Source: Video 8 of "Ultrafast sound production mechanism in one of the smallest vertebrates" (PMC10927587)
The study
The authors combine high-speed video, sound recording, micro-CT and gene expression to ask how males of this transparent, roughly 12 mm fish make their pulsed sounds. In a related species, a muscle, an enlarged rib and a cartilage were known to lie beside the swim bladder.

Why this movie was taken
To look inside a vocalizing male from the side. Fish were kept in groups of 3 to 4 in a small tank; sounds picked up by a hydrophone triggered the camera. Top panel: brightfield side view with infra-red backlight, no fluorescent marker, head to the right; the swim bladder has an anterior and a posterior chamber. Bottom panel: sound trace against time in ms, with a vertical line at 0, probably the moment of the image shown. Recorded at 5,000 frames per second (0.2 ms apart), played 100 times slower. The file opens with a title card. No scale bar; genotype not stated.

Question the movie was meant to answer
Do any internal structures near the swim bladder move when the fish makes sound, and if so which, in what direction and when relative to the sound trace?

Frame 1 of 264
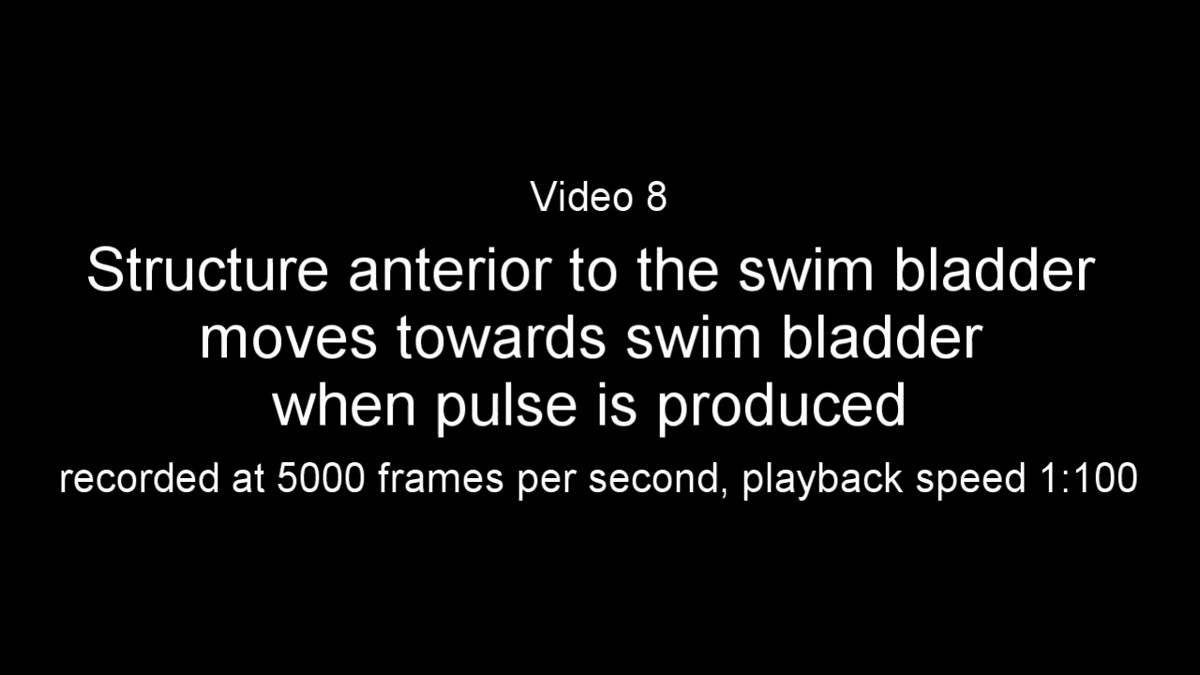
The sound-producing system of a male Danionella cerebrum is built around its gas-filled swim bladder, whose compressible gas makes it an efficient sound radiator in water. In a related species, a muscle, an enlarged rib and a cartilage lie beside the bladder. Their arrangement suggests that the muscle loads or moves the skeletal parts, which then strike or press on the anterior chamber, so its wall and gas vibrate and emit a short pulse. Contraction alone is usually slower than such a pulse, so a stiff element that stores tension and releases it suddenly is an attractive guess, but muscle pulling directly on the bladder wall remains an alternative.

Because the fish is transparent, infra-red backlight should reveal the gas chambers and dense tissue inside a freely vocalizing male. Sampling every 0.2 ms can show whether a structure moves before, during or after each pulse; movement that precedes the sound would fit a driver, whereas movement that only follows would fit passive recoil.

No animal or sound trace is visible yet, so its physiological state cannot be judged. The title card gives only the authors' conclusion, that a structure anterior to the bladder moves towards it during a pulse, without identifying it as rib, cartilage or muscle.

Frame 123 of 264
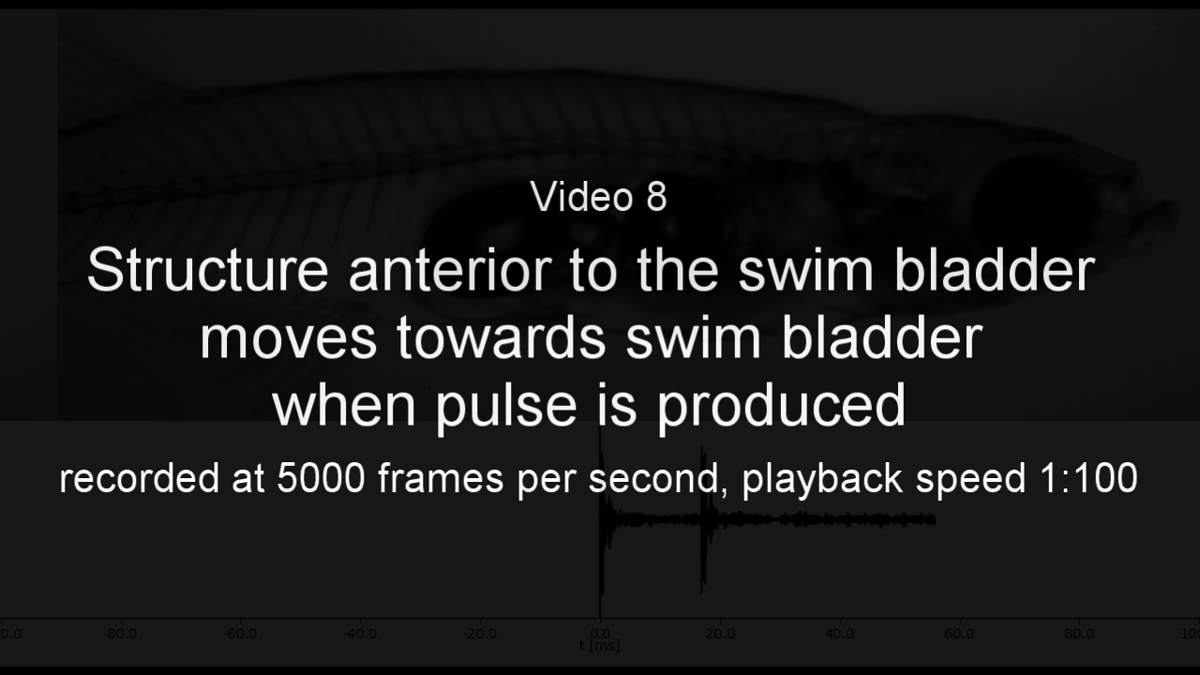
The male appears to be at the start of a short, two-pulse stretch of sound. The trace holds two bursts about 17 ms apart, near 60 per second. Each rises almost at once and dies away within a few milliseconds, as expected if a sudden push sets the gas and wall of the bladder ringing and the surrounding tissue and water damp it. Tank reverberation could lengthen that tail. The spacing is probably set by the firing rhythm of the motor neurons driving the sonic muscle, with one mechanical event per burst.

The fish is only fading in, but its gas-filled chambers already stand out as dark bodies below the spine, because gas bends the backlight away. No movement of any structure can be judged yet. As the trace begins at the first pulse, the second offers the better test of what moves beforehand, with a roughly 17 ms lead-in to follow.

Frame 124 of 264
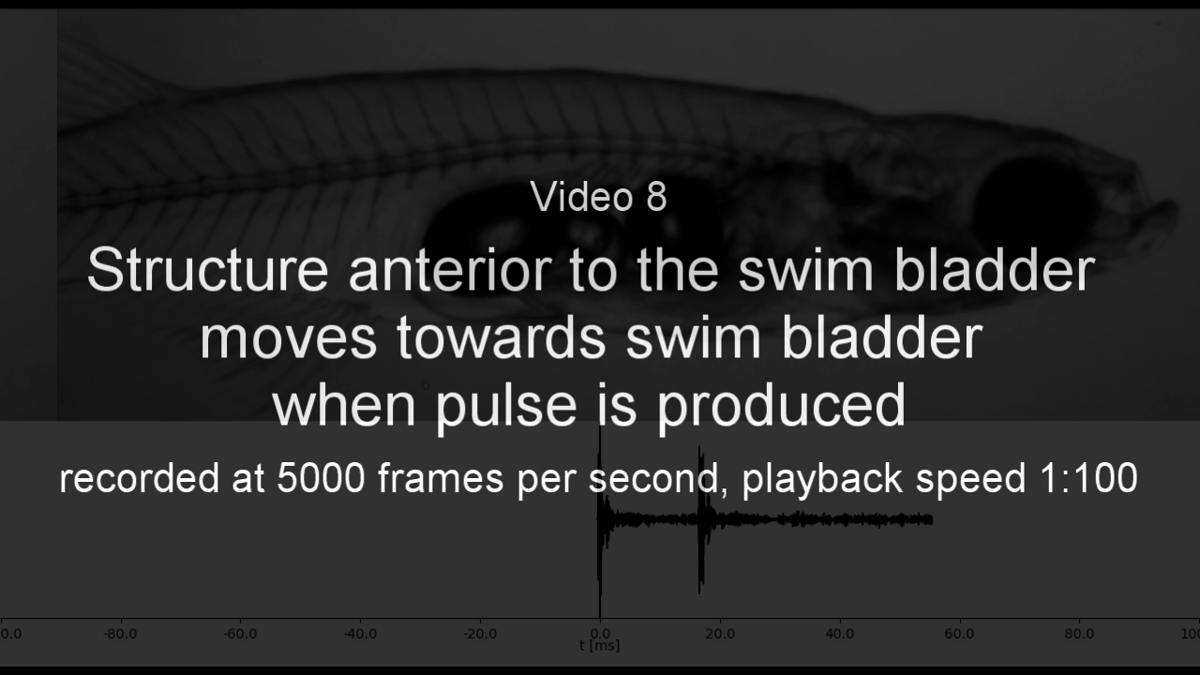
The male is now a fraction of a millisecond into his first sound pulse: the trace has slid by roughly 0.4 ms, so the loud opening of the burst lies at the time mark. If a skeletal part strikes or presses on the bladder, its fastest movement should fall close to this moment. None can be made out, however, because the picture is still fading in under the title and its brightening would hide a small shift.

The anatomy is clearer. Both gas chambers lie below the vertebral column, and the anterior one sits just behind dense, mottled tissue at the back of the head. Anything pushing on the bladder from in front would have to act across this short gap. The rib, cartilage and muscle cannot be told apart there yet. The body outline and spine hold the same posture, so no obvious swimming stroke accompanies the pulse over this brief step.

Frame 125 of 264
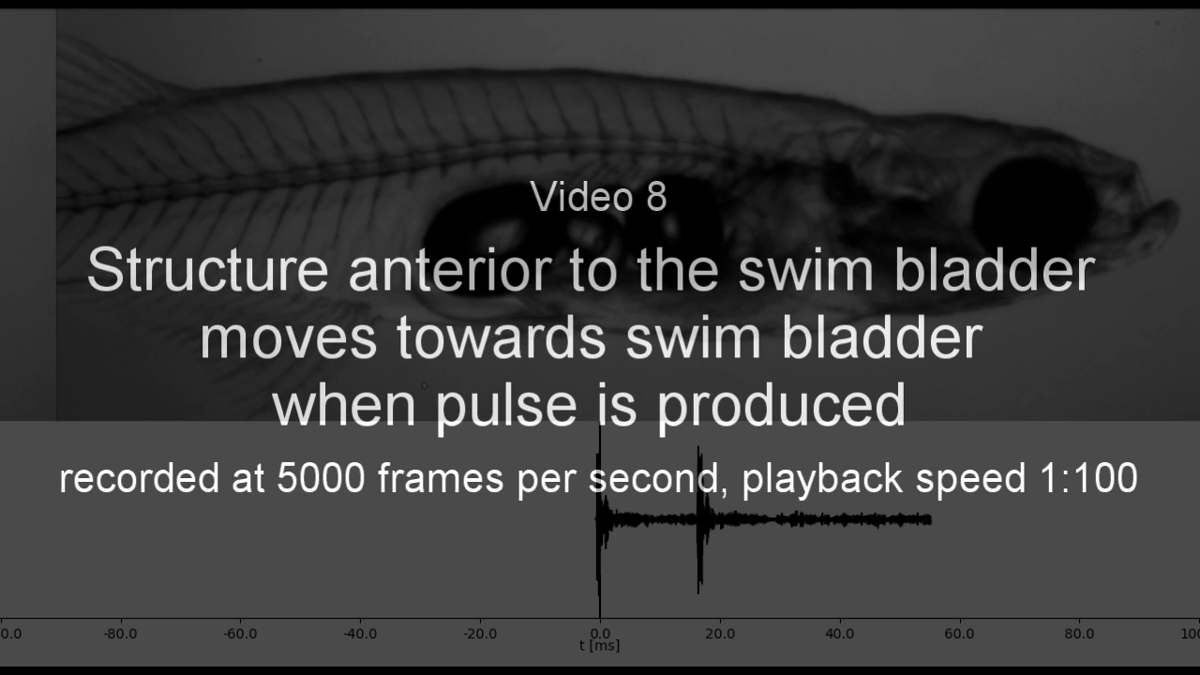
The male is still within the opening of his first pulse, having advanced by only a few tenths of a millisecond, and the loud part of the burst remains at the time mark. Neither swim-bladder chamber visibly changes outline, and the mottled tissue in front of the anterior chamber shows no shift beyond its brightening in the fade-in. This does not rule out a strike: the wall vibrations that radiate sound are probably tiny compared with the chamber, and a driving structure may already have moved before this view began.

Sound crosses a few centimetres of water in hundredths of a millisecond, so if picture and trace are well synchronised, the hydrophone adds almost no delay. Whatever drives the bladder should therefore be moving, or have just finished moving, about now. The body axis also stays still, so the pulse again comes without an obvious contraction of the trunk muscle.

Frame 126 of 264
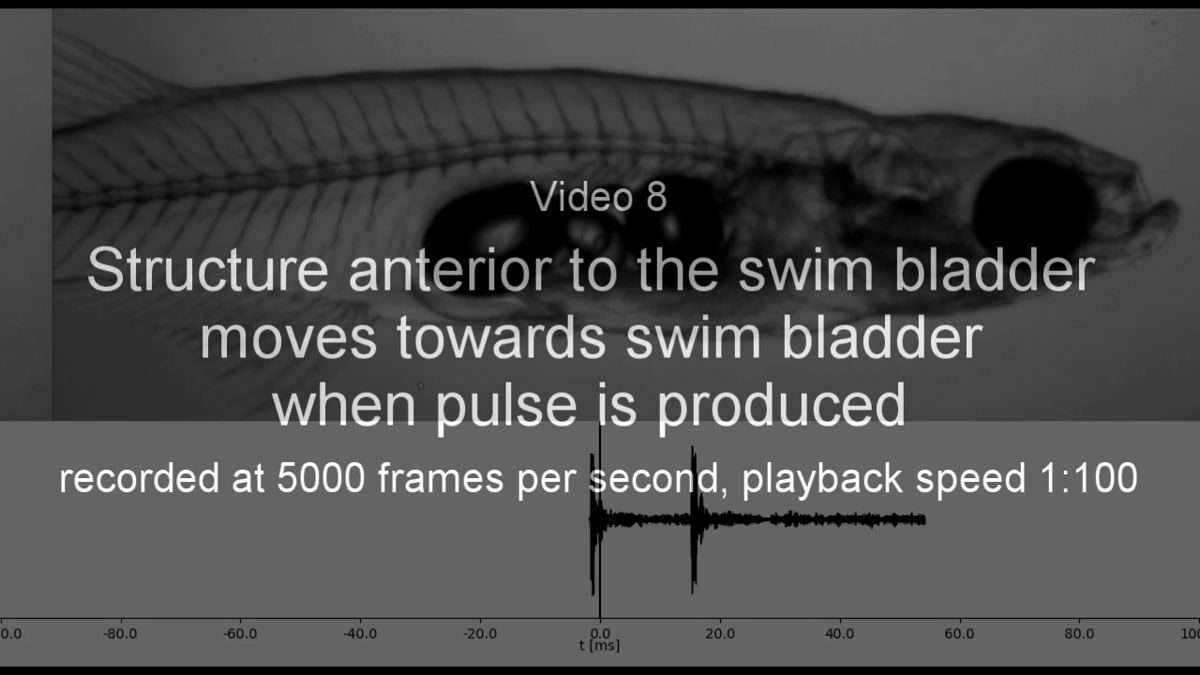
The first pulse has passed its loud opening and is dying away: the trace has advanced by about 1 ms, putting the burst's onset roughly 1.5 ms behind the time mark. The bladder's gas and wall are probably ringing down now, losing energy to sound, water and surrounding tissue. If a skeletal part struck the chamber, its fast inward movement should be over, and it would be returning or still held against the wall. No movement can be made out: the chambers keep their outlines, and the tissue in front of the anterior one changes only in brightness.

The next pulse is about 15 ms away. A single muscle would have to relax and contract again in that time. Taking turns between left and right would ease that demand, but in another recording from this study, made along the body axis, calls at about 60 pulses per second displace the same side of the bladder each time, so one muscle is the better guess here.

The fish stays in place while the picture's edge shifts, so the view is probably aligned to the fish. The earlier notes can therefore speak for unchanged posture, but not for absence of whole-body drift.

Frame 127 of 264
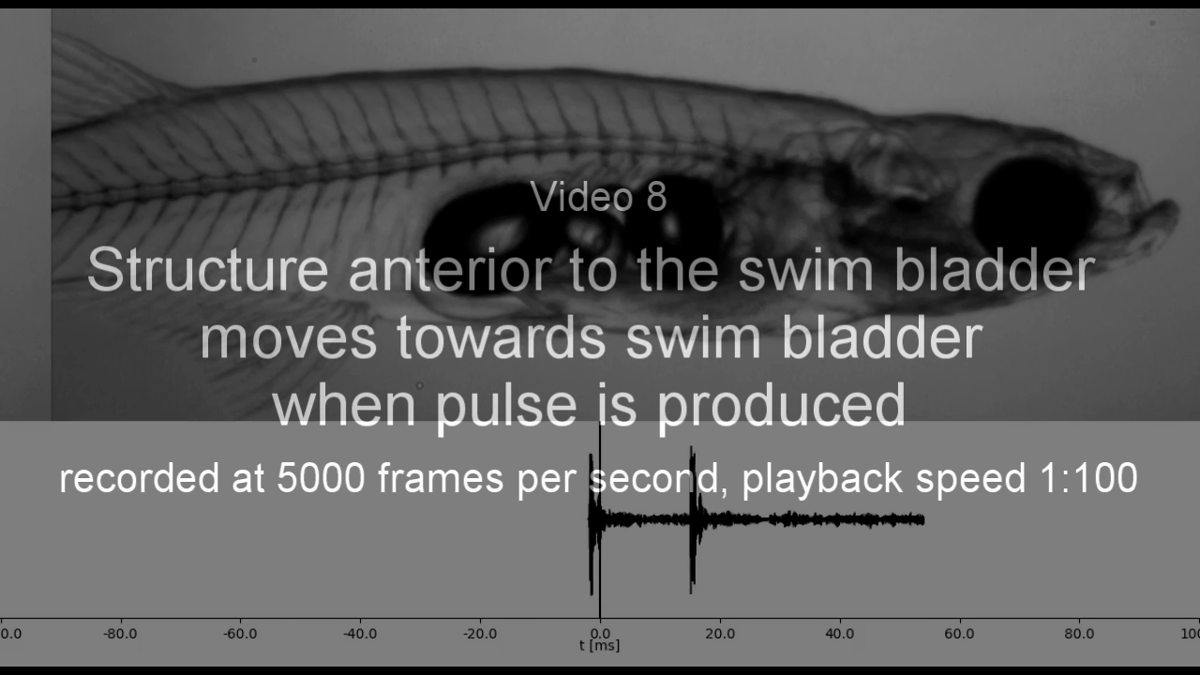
The male is still in the decaying part of his first pulse: the trace has advanced by only about 0.2 ms, and the time mark lies just under 2 ms after the burst's onset. Nothing in the body visibly moves in this step. Both swim-bladder chambers keep their outlines, and the tissue between the anterior chamber and the head holds its position as the image brightens.

That stillness limits only fast movement. If a rib or cartilage has been driven towards the bladder and is now returning as the muscle relaxes, the return could be spread over much of the roughly 15 ms before the next pulse, and would then be too small to see in one step. It should appear as a gradual widening of the gap in front of the anterior chamber. If the part has already sprung back, or never moved far, that gap should stay constant until the next pulse. The title still covers the lower part of this region.

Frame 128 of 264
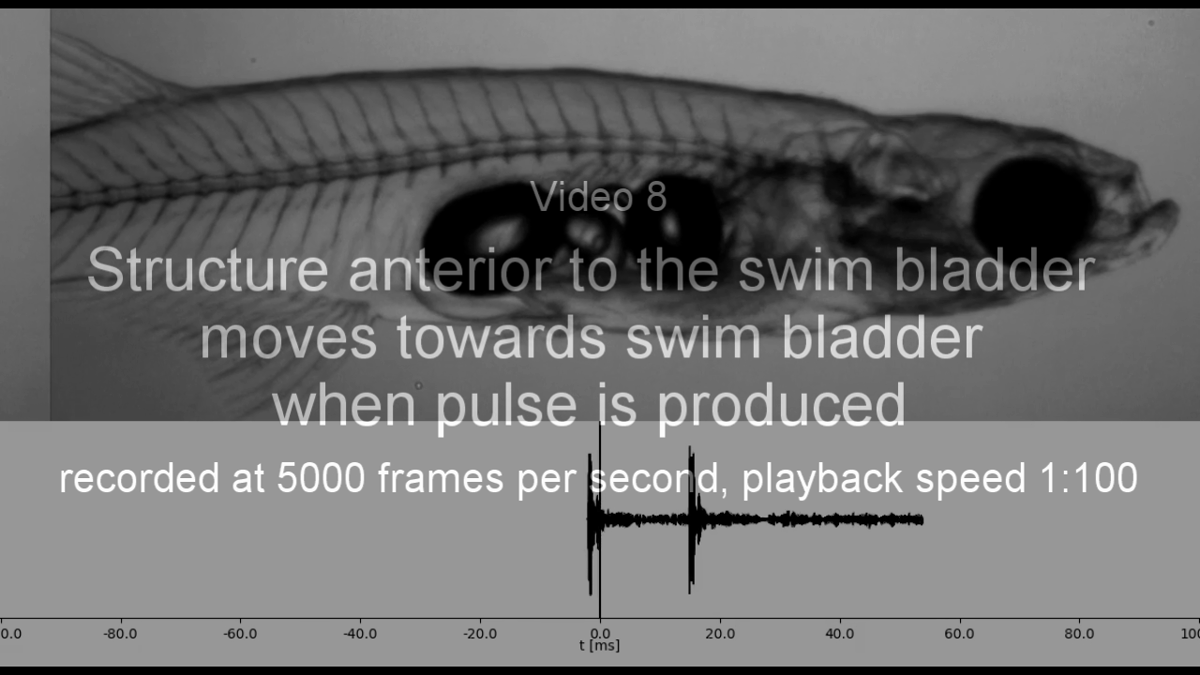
The male remains in the fading part of his first pulse, about 2 ms after its onset, and the trace has advanced by only about 0.2 ms. No internal structure visibly moves. The light passing through the middle of each gas chamber keeps its shape, which argues against a large deformation of the bladder in this step, though tiny sound-producing vibrations would not show. The tissue in front of the anterior chamber also holds its place as the picture brightens.

Both bursts carry a smaller second swell about 1.5 ms after onset, so it probably belongs to each pulse rather than to chance noise. A single echo is unlikely, since sound travels about 2 m in that time, but repeated reflections or tank resonance could produce it. It could also be a rebound of the bladder or of whatever pushes it; with no visible motion here, these cannot be separated.

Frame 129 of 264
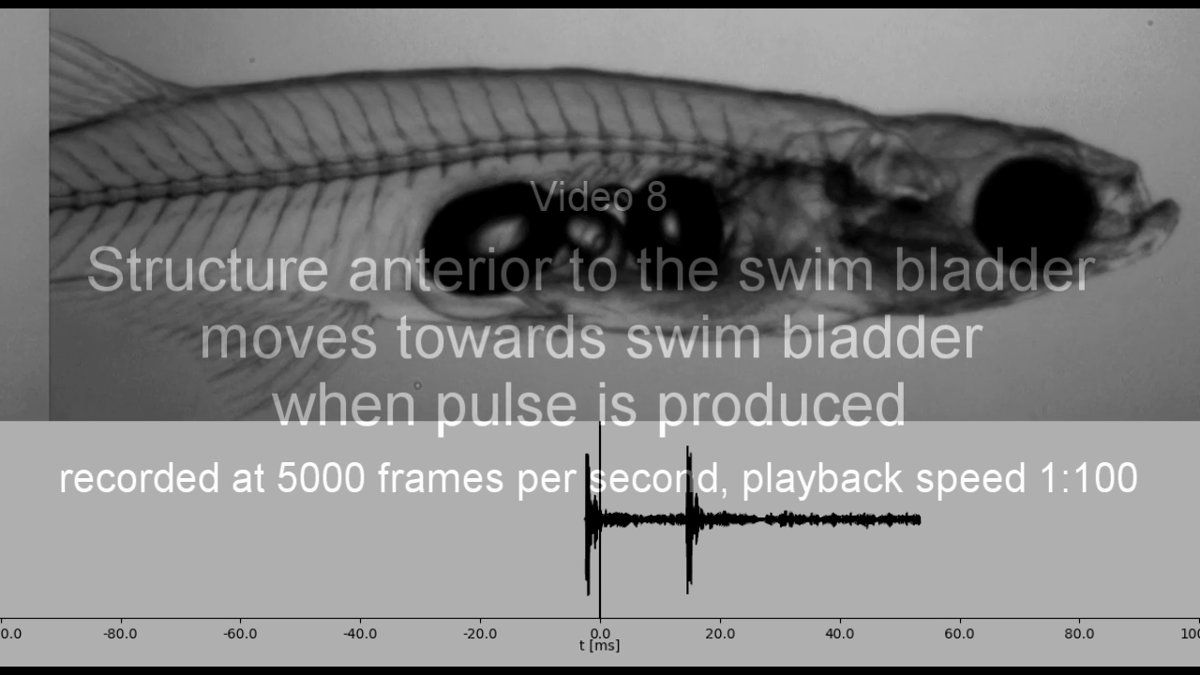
The male has passed the second swell of his first pulse and is entering the quiet interval: the trace has advanced by about 0.4 ms, leaving the onset roughly 2.4 ms behind the time mark. Sound has fallen close to background, so the bladder is probably strongly damped by its wall and surrounding tissue, which keeps each pulse brief and separate from the next.

No internal structure visibly moves. Both chambers and the tissue in front of the anterior one keep their outlines as the picture brightens.

A bladder radiates sound according to how abruptly its volume changes, so quiet does not mean that a driven part has let go. It could still be held against the chamber by a contracted muscle, be returning smoothly, or be back already. The trace stays low until the next pulse, about 14.5 ms ahead, so whenever the part returns, it does so without a second loud click.

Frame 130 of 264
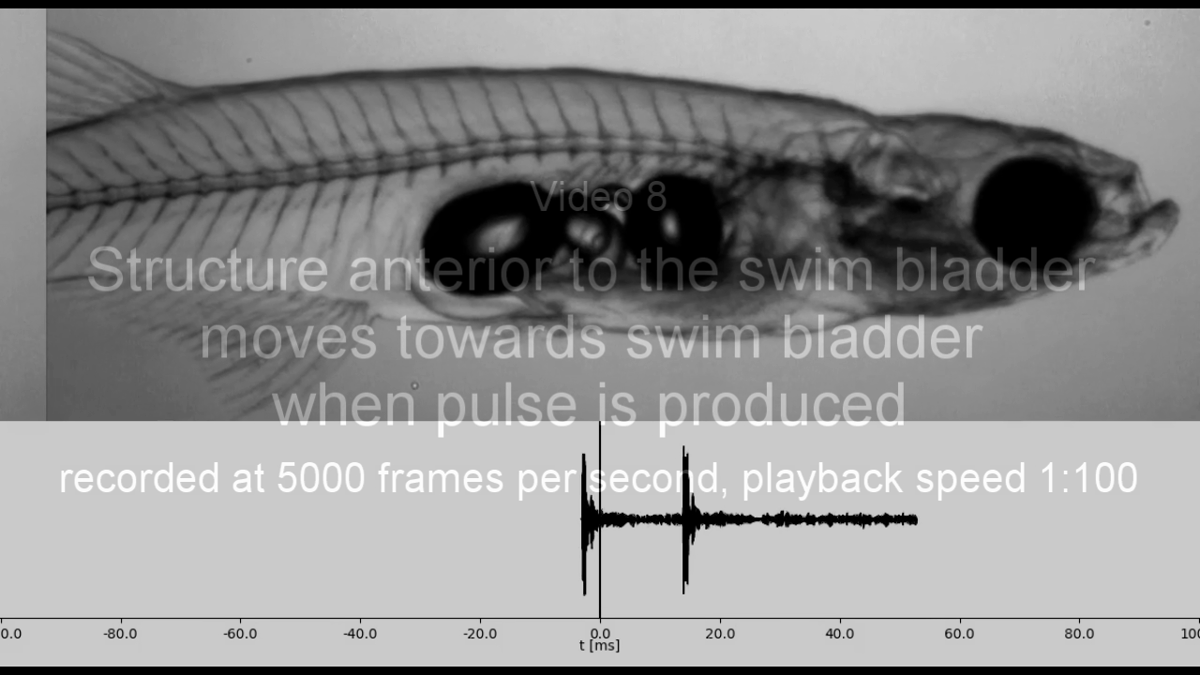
The male is now in the quiet gap between pulses, about 3 ms after the first onset and 14 ms before the second. The trace has advanced by about 0.6 ms and stays near background, so the bladder is no longer radiating detectable sound. Both chambers and the mottled tissue in front of the anterior one keep their outlines. If a part had been pushed towards the bladder, it is being held there, is already back, or is returning too gradually to show in this step. A held push would be silent, because a steady bladder volume radiates no sound.

The fish itself probably is moving: specks in the background slip tailward together with the picture's edge while the aligned body stays put, as expected if he is drifting forward. Assuming a 12 mm fish, this is very roughly a few centimetres per second. With the spine's curve unchanged, he may be coasting, though half a millisecond is too short to exclude a slow tail beat. Such drift carries the whole body along, so a driver must show as movement relative to the spine and bladder.

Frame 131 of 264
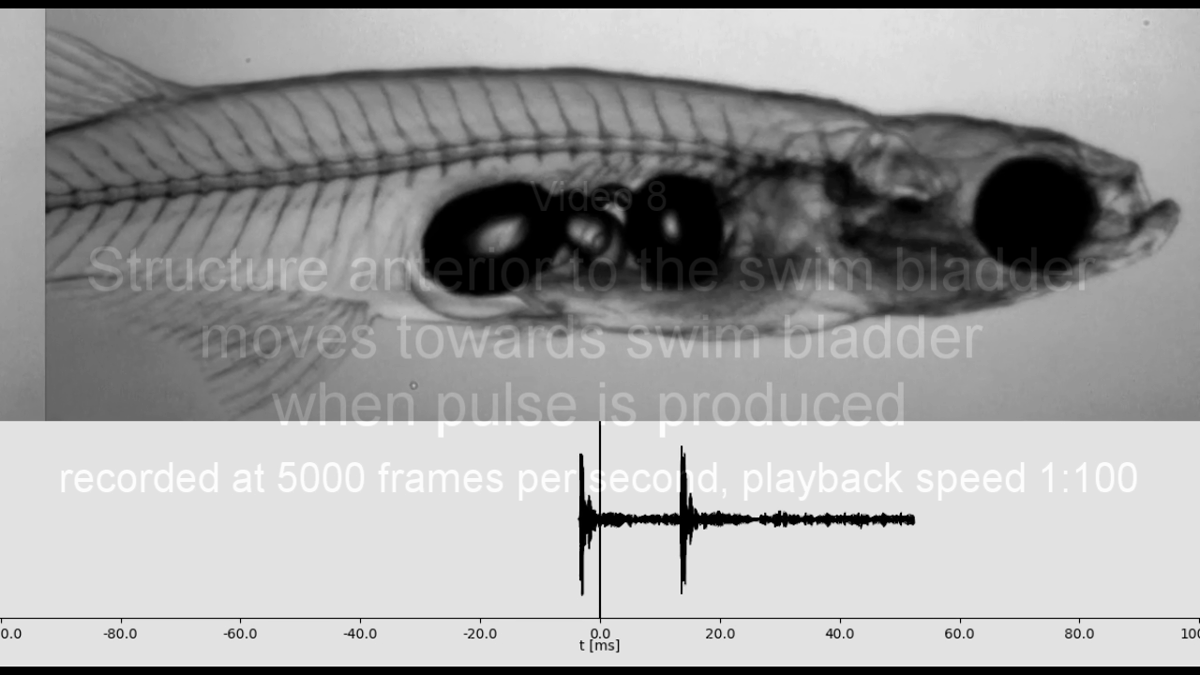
The male stays in the silent interval, about 3.5 ms after the first pulse began and 13.5 ms before the second. The trace advances by about 0.4 ms at background level, and nothing moves relative to the spine or bladder: both chambers keep their outlines and the gap in front of the anterior one neither widens nor narrows. No return of a driven part has been seen since the pulse came into view, so the part may be held where the stroke left it.

If one sonic muscle powers both pulses, it must relax before it can act again, with calcium being pumped back into its internal stores. In the toadfish's superfast sonic muscle the calcium signal lasts only about 2 ms (PMC5699865), and rapid calcium removal is what permits repeated twitches. Whether this muscle is still pulling or already relaxing cannot be seen here.

As the title fades, thin, dark oblique streaks become clearer against the front of the anterior chamber. They could be edges of rib, cartilage or muscle, or simply overlying tissue, but they give a landmark for judging whether something moves beside the bladder.

